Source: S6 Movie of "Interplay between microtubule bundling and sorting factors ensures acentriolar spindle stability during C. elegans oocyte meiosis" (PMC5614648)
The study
C. elegans oocytes build their meiotic spindles without centrioles. The authors deplete KLP-15 and KLP-16, two nearly identical minus-end-directed motors of the kinesin-14 family, by RNAi (one RNAi clone targets both) and follow spindles and chromosomes by live and fixed imaging.

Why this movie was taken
It compares anaphase in two oocytes, filmed inside live, intact worms. Left: labelled Control (the caption says wild-type). Right: klp-15/16(RNAi). Green is GFP::tubulin (microtubules); red is mCherry::histone (chromosomes). Imaging was by spinning disk confocal, typically 10 to 12 planes 1 µm apart every 20 to 45 s, shown as maximum projections. Each panel has its own clock, apparently min:s, starting at 00:00; in the last frame they read 12:45 (left) and 10:06 (right), so the panels are not synchronised. Scale bars: 5 µm left, 10 µm right. Other red or green objects in the field are not identified by the paper.

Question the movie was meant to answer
How do the microtubules and chromosomes behave during anaphase when KLP-15/16 are depleted, compared with the control?

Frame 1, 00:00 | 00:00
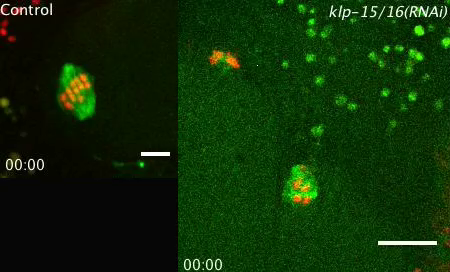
A C. elegans oocyte sheds half of its chromosomes at each meiotic division using a spindle built without centrioles. From other work, microtubules assemble around the six bivalents after nuclear envelope breakdown, and motors and crosslinkers sort them so that minus ends point outward and gather into two poles. Lateral bundles run alongside the chromosomes. At anaphase the spindle shortens and usually turns end-on to the cortex, then microtubules between the separating sets help drive them apart, one set entering a polar body. Kinesin-14 motors can crosslink and slide microtubules, so depleting KLP-15/16 asks whether bundling and pole formation need them, and whether chromosomes can segregate if these fail.

The control has a finished bipolar spindle. GFP::tubulin is densest in two opposed, tapering polar regions, about 10 µm apart, and the histone-labelled chromosomes sit between them as paired lobes in a tilted double row. That fits bivalents at metaphase or just entering anaphase, probably of meiosis I.

The depleted oocyte has assembled microtubules around its chromosomes, so polymerisation continues, but they form a compact, rounded mass about 7 µm long without two evident poles. Its chromosomes are scattered rather than aligned, suggesting that the microtubules were never sorted into one shared axis, although an unfavourable viewing angle could contribute.

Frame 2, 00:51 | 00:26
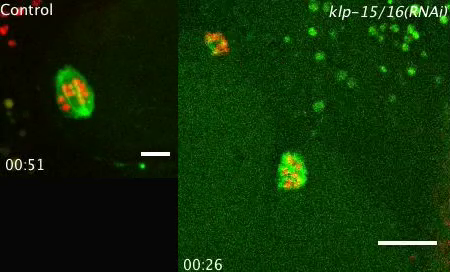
The control spindle is probably being remodelled at the start of anaphase, but its chromosomes are not yet clearly separating. It is still about 10 µm long, while its angular, tapering ends have softened into a smoother ellipse, suggesting that the microtubules focused at the poles are loosening. The tidy double row of chromosomes is now broken up by straight GFP::tubulin streaks running lengthwise, probably microtubule bundles lying alongside and between the chromosomes. A roll of the spindle about its long axis could explain part of this rearrangement.

The depleted oocyte keeps its chromosomes inside one microtubule mass, roughly 6–7 µm long, that still lacks paired poles. Half a dozen or so histone foci stay spread through it without a shared plate, and no two sets are moving apart. Because the arrangement looks different from a moment ago yet is no more bipolar, an unlucky viewing angle becomes a slightly weaker explanation. The mass shifts position along with its surroundings, probably movement of the worm rather than spindle migration.

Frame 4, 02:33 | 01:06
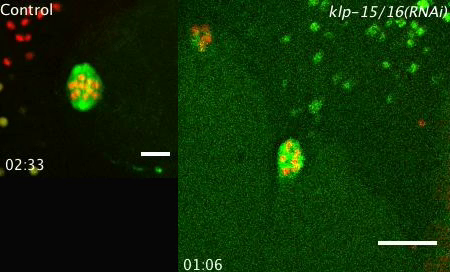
The control spindle is shortening, probably as it enters anaphase. It goes steadily from about 10 to 8.5 µm over 100 seconds and becomes a rounder ellipse. In C. elegans oocytes shortening precedes separation, with polar microtubules thought to disassemble or slide inward. Here both chromosome-free ends remain rich in GFP::tubulin, so the poles are compacting rather than gone. The spindle also turns as it shortens, so tilting out of the imaging plane could exaggerate the change. Its chromosomes again occupy a central band with no clear gap, making a roll the likelier cause of their earlier disorder.

The depleted oocyte shows no comparable shortening: its microtubule mass stays about 6.5 µm long and narrows only slightly. Histone foci now lie mostly around a tubulin-rich centre, but they form neither a plate nor two clear sets. This could be early internal reorganisation or simple rotation. The mass also shifts about 2 µm relative to nearby objects, so worm movement alone may not explain its displacement.

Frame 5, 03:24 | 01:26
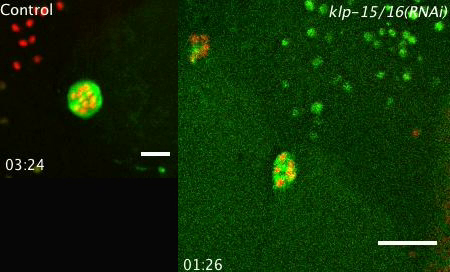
The control spindle is compacting while it swings round: its visible length falls from about 8.5 to 6.5 µm in 51 seconds, faster than before, while its width stays near 6 µm. Its chromosome-free ends no longer stand out as two caps; GFP::tubulin forms a rim around tightly clustered chromosomes. Total GFP::tubulin hardly changes, so microtubules are probably being drawn or slid inward more than lost. Straight tubulin bundles still cross the mass lengthwise, now turned by roughly 30°, so the spindle's axis lies largely in the image plane. That makes the rounding mainly real shortening rather than an end-on view, although some depth tilt is possible. The two chromosome sets are not yet apart.

The depleted oocyte's mass remains about 6.5 µm long but is beginning to change: it narrows from about 4.4 to 3.9 µm and loses roughly a fifth of its GFP::tubulin. Its chromosomes are also starting to sort, with three separate histone foci along one side facing a fused band on the other, about 2 µm apart across a tubulin-rich channel. Because this arrangement was already emerging a moment ago, it is probably real rather than tumbling. Distant histone-labelled objects shift in much the same direction, so tissue movement explains most of the mass's displacement.

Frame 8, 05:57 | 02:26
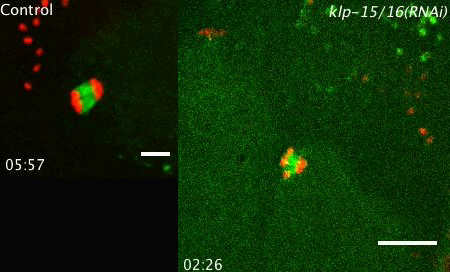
The control oocyte is now clearly in anaphase: its chromosomes have split into two compact sets that move apart with microtubules between them. At 04:15 the chromosomes still lie in rows with straight tubulin bundles between them, and those bundles already point along the axis on which the sets part, about 2.6 µm at 05:06 and 4 µm now. That axis is more than 40° from the spindle's direction before it rounded up, so the spindle turned as it shortened. Total GFP::tubulin falls by about half after 03:24, vanishing outside the sets and remaining between them, so polar microtubules were lost after compaction. In these oocytes, central microtubules are thought to push the sets apart while poles are dispensable (PMC5684144), which fits this layout.

The depleted oocyte makes a similar change without first building poles. Its microtubule mass shrinks from about 6.5 to 5 µm, mostly by 02:06; tubulin outside the chromosomes largely disappears, and a bright core remains. The three foci on one side now clearly face one large fused group on the other, with similar total histone signal. Anaphase has therefore probably begun as a rough two-way split, although one side is spread out and not yet a compact set.

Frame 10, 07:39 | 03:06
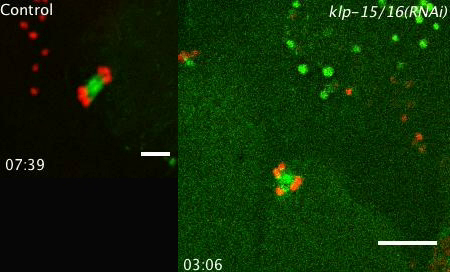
The control oocyte is extending its segregation apparatus as anaphase continues. The chromosome sets go from about 4 to just over 5 µm apart by 06:48, then barely separate further by 07:39 while their shared axis turns. The microtubule array between them narrows from roughly 4 to 2.5 µm, with GFP::tubulin strongest near its middle. Getting longer and thinner fits antiparallel microtubules sliding apart while bundling or losing outer members. The pause may be real, or tilt may hide some elongation.

The depleted oocyte is also moving chromosomes outward, but one side does not travel as a unit. The row of three foci breaks into a pair and a single focus, so three groups now surround a shared tubulin core. The pair moves from about 2.7 to 3.6 µm from the large group opposite, while the single focus stays just under 3 µm from it. Tubulin overlaps the chromosomes less. The pair and single focus together carry about as much histone signal as the large group, so they are probably one splayed set rather than evidence of three equal directions. Anaphase forces therefore probably still act without organised poles, but on a poorly gathered set; the projection flattens depth.

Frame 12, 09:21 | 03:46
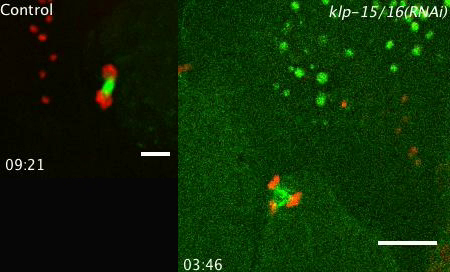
The control oocyte is consolidating its central microtubules rather than visibly pushing its chromosomes farther apart. The array between the two sets narrows from roughly 2.4 to 1.7 µm and its GFP::tubulin becomes more concentrated, probably through bundling and loss of outer microtubules. The apparatus swings by roughly 35°, mostly after 08:30, without a matching turn of the neighbouring histone-labelled objects. The spacing of the sets drops slightly, from about 5 to 4.6 µm, during that swing, so depth tilt probably hides some of the length, and whether elongation has truly paused stays open.

The depleted oocyte continues segregating, with one set still splayed. The pair and the single focus now lie about 4.4 and 3.7 µm from the large group opposite, up from 3.6 and 2.9 µm, and about 4 µm from each other. The two foci of the pair merge into a compact clump. GFP::tubulin forms an open, three-armed network reaching toward the groups rather than a single bundle. Outward force therefore persists with KLP-15/16 depleted; what appears to be missing is microtubule alignment into one axis, which could let one set be pushed apart as it moves. The smallest group is dimmer and probably holds less chromatin, though depth could contribute.

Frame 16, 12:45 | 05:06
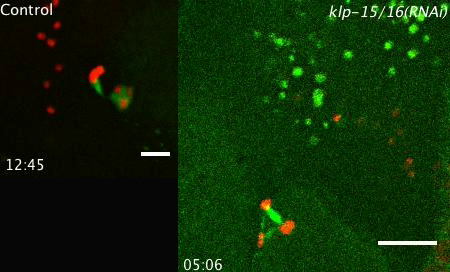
The control oocyte is finishing meiosis I and probably starting its meiosis II spindle. The two chromosome sets differ from 11:03 on: one stays bright and compact, the other dims and then resolves into several foci. By 12:45 fresh GFP::tubulin clouds around those foci, as expected of the set retained in the egg. The old array bends, then thins on this side until at most a faint strand joins it, and tapers from the compact set, the likely first polar body, although no membrane is visible. The sets are now about 6 µm apart.

The depleted oocyte converts its open network into straight bundles linking chromosome groups in pairs, mostly between 04:26 and 04:46. The thickest joins the two larger groups and thinner ones reach the third, while the groups spread to about 5–6 µm apart. Late anaphase bundling therefore does not require normal KLP-15/16 levels: microtubules align locally, but along several axes. Another crosslinker probably does this; when KLP-15/16 are missing, SPD-1/PRC1 is reported to bundle anaphase microtubules and KLP-18 to organise them (PMC6136686), though neither is labelled here.

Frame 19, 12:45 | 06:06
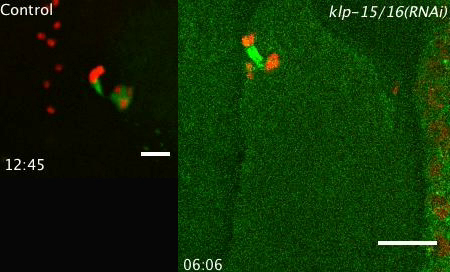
The depleted oocyte is concentrating its midzone microtubules onto one dominant axis. The thin bundle linking the smallest chromosome group to its farther neighbour is gone by 05:26, and its other link, running to the inner end of the thick bundle, dims to a faint haze by 06:06 without clearly breaking. The thick bundle between the two larger groups persists, about 1.5–2 µm wide. Weak links probably disassemble while the densest bundle survives, perhaps because more crosslinkers stabilise it.

Outward movement has largely stalled: the larger groups stay about 5–6 µm apart, while the third falls from about 5 to 4 µm from its nearer neighbour. It may have lost the microtubules holding it away, or the apparatus may have tilted. It now looks like two foci and remains separate. At 06:06 it and one large group both lie along the oocyte edge, with the other large group deeper inside, and the two at the edge together match the inner group's histone signal. That supports a roughly two-way split with a splayed outer set. The apparatus's sudden long shift at 06:06 comes with a shift of the oocyte outline, so worm movement explains it.

The control recording has ended and its last frame is held, so it adds nothing new.

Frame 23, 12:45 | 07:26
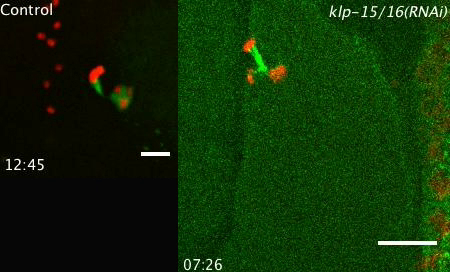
The depleted oocyte is keeping its late-anaphase midzone rather than dismantling it, and its chromosomes are at most creeping apart. The larger groups measure about 6 µm apart through 07:06, then nearly 7 µm at 07:26. Surrounding nuclei change focus around 07:06, so tilt could account for much of that last jump, and renewed elongation remains tentative.

The dominant microtubule bundle repeatedly looks broad, then narrow, and resolves into two parallel strands at 07:06. It is probably a ribbon or pair of bundles turning face-on and edge-on, so its slim look at 07:26 is not proof of compaction. Local parallel bundling therefore persists despite KLP-15/16 depletion, presumably held by other crosslinkers.

The bundle's inner end points between the inner large group and the smallest, and faint GFP::tubulin still reaches toward the smallest at 07:26, so that group keeps a weak tie to the midzone. It stays beside the oocyte edge with the outer large group, about 5 µm from it, and those two together hold about half of the histone signal. The split is thus still roughly two-way but imperfect, with the outer set in two pieces. The control frame is still held.

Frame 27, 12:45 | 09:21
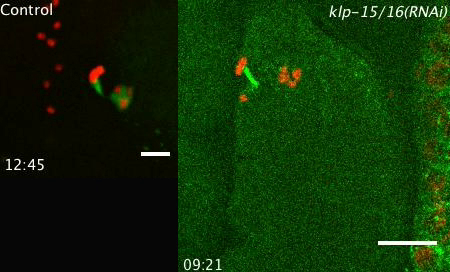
The depleted oocyte is ending anaphase: one large chromosome set detaches from the midzone and is left inside the egg, while the other two groups stay along the oocyte edge. A gap between this set and the bundle's free end is clear by 07:46 to 08:06. The set then moves from about 7.5 to 8.5 µm from the other large group, mostly by 08:36. The bundle shortens slightly rather than spanning this gap, so the late movement is probably cytoplasmic drift or tilt, not midzone pushing.

The inner set also loosens into several foci, about five at 08:36, ending as an open horseshoe, much as the control's retained set did when it approached meiosis II. No clear GFP::tubulin cloud surrounds it yet. Reaching this stage suggests that meiotic exit proceeds despite disordered segregation.

The smallest group stays about 4.5–5.5 µm from the outer large group while its distance from the inner set grows from about 5 to nearly 9 µm, so it parts company with the inner chromosomes and belongs to the outer side. Its link to the bundle is now very faint. Polar body extrusion is not visible, and the control frame is still held.

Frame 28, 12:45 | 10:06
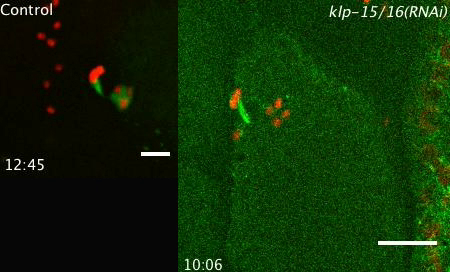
The depleted oocyte is individualising the chromosomes it has retained, probably as it leaves meiosis I. The inner set's horseshoe opens into four separate histone foci. That is fewer than the six chromosomes of a full haploid set, but about five were seen at 08:36 and the set's total histone signal drops by about a third since 09:21, so some have probably moved out of view; overlap or missegregation is also possible. No distinct GFP::tubulin cloud surrounds them, unlike in the control's retained set, so meiosis II spindle assembly is not yet evident.

The inner set now lies about 7.5 µm from the large outer group, down from 8.5, which supports drift or tilt over midzone pushing. The midzone bundle stays about 4 µm long, attached near the outer group and slightly bent. The smallest group remains separate at the oocyte edge. The whole assembly's shift follows the oocyte outline, so the worm moved.

Overall, this oocyte never formed two evident poles, yet still bundled microtubules and separated its chromosomes roughly in half, with one set broken into two pieces. Kinesin-14 thus seems important for early spindle organisation, while anaphase can partly proceed through other crosslinkers. RNAi may leave some motor behind.

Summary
C. elegans oocytes build a meiotic spindle without centrioles, then lose its polar microtubules and use those between the chromosomes for anaphase. The control starts bipolar, with ordered chromosomes (00:00). It shortens and rounds up by 03:24 with little loss of GFP::tubulin, turning as it does so, then loses its outer microtubules as it splits into two sets by 05:06. These reach about 5 µm apart by 06:48 while the midzone array narrows into a bundle (09:21). By 12:45 one set stays compact, probably as the polar body, while GFP::tubulin gathers around the other, probably for meiosis II.

The klp-15/16(RNAi) oocyte starts as a rounded microtubule mass with scattered chromosomes and no evident poles. From about 01:26 the mass loses tubulin and three histone foci face one fused group. The three-focus side splays into two clumps, giving three groups around an open microtubule network (03:46). Straight bundles form by 04:46, and one dominates by 06:06, with the larger groups about 5–6 µm apart. The inner group detaches around 07:46–08:06 and shows four foci by 10:06, while the other two stay along the oocyte edge. Polar body extrusion was not visible in either oocyte.

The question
With KLP-15/16 depleted, microtubules still remodel at anaphase and chromosomes still move outward, but without a bipolar starting point. The control goes from ordered spindle to two compact sets joined by one bundle (00:00, 03:24, 09:21). The depleted oocyte goes from disordered mass to a roughly two-way split with one splayed set around an open network, then to straight bundles (00:00, 03:46, 06:06). The two outer groups together hold about half of the histone signal, so the split is near even in bulk but not shown to be accurate. Kinesin-14 therefore seems needed for early organisation, but not strictly for late bundling or separation. Work on this depletion reports that SPD-1 bundles and KLP-18 organises the anaphase microtubules instead (PMC6136686).

The movie answers the descriptive question clearly for this pair, but the mechanism only partly. There is one oocyte per condition, residual motor is possible, projections flatten depth, and no other crosslinker is labelled in it.

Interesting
1. The late bundle stays with the outer chromosome set and leaves the inner one in both oocytes (12:45 control; 10:06 depleted). Detachment may be biased by the cortex, independently of spindle poles. The control in the same paper's SPD-1::GFP movie looks similar, but its depleted oocyte keeps the bundle between the sets, so confidence is low to moderate. Test: membrane and midzone markers across many oocytes, plus laser cutting of the bundle.

2. The smallest chromosome group begins on the same side as the outer set, breaks away from it by 03:06 and stays separate at the oocyte edge to the end. It is probably a fragment of that set left off the main axis, risking aneuploidy if it is retained. Its separateness is fairly certain; its fate is unknown. Test: count chromosomes in 3D and follow polar bodies and pronuclei.

3. The retained chromosomes individualise without a tubulin cloud by 10:06, unlike the control's. Both recordings run a similar time past the point where the sets are about 2.6 µm apart, nearly 8 minutes, so stopping early does not easily explain the difference. Meiosis II assembly may be delayed or impaired, but a faint cloud could hide in the brighter background. Low confidence with one cell each. Test: longer recordings of many oocytes aligned to anaphase onset.

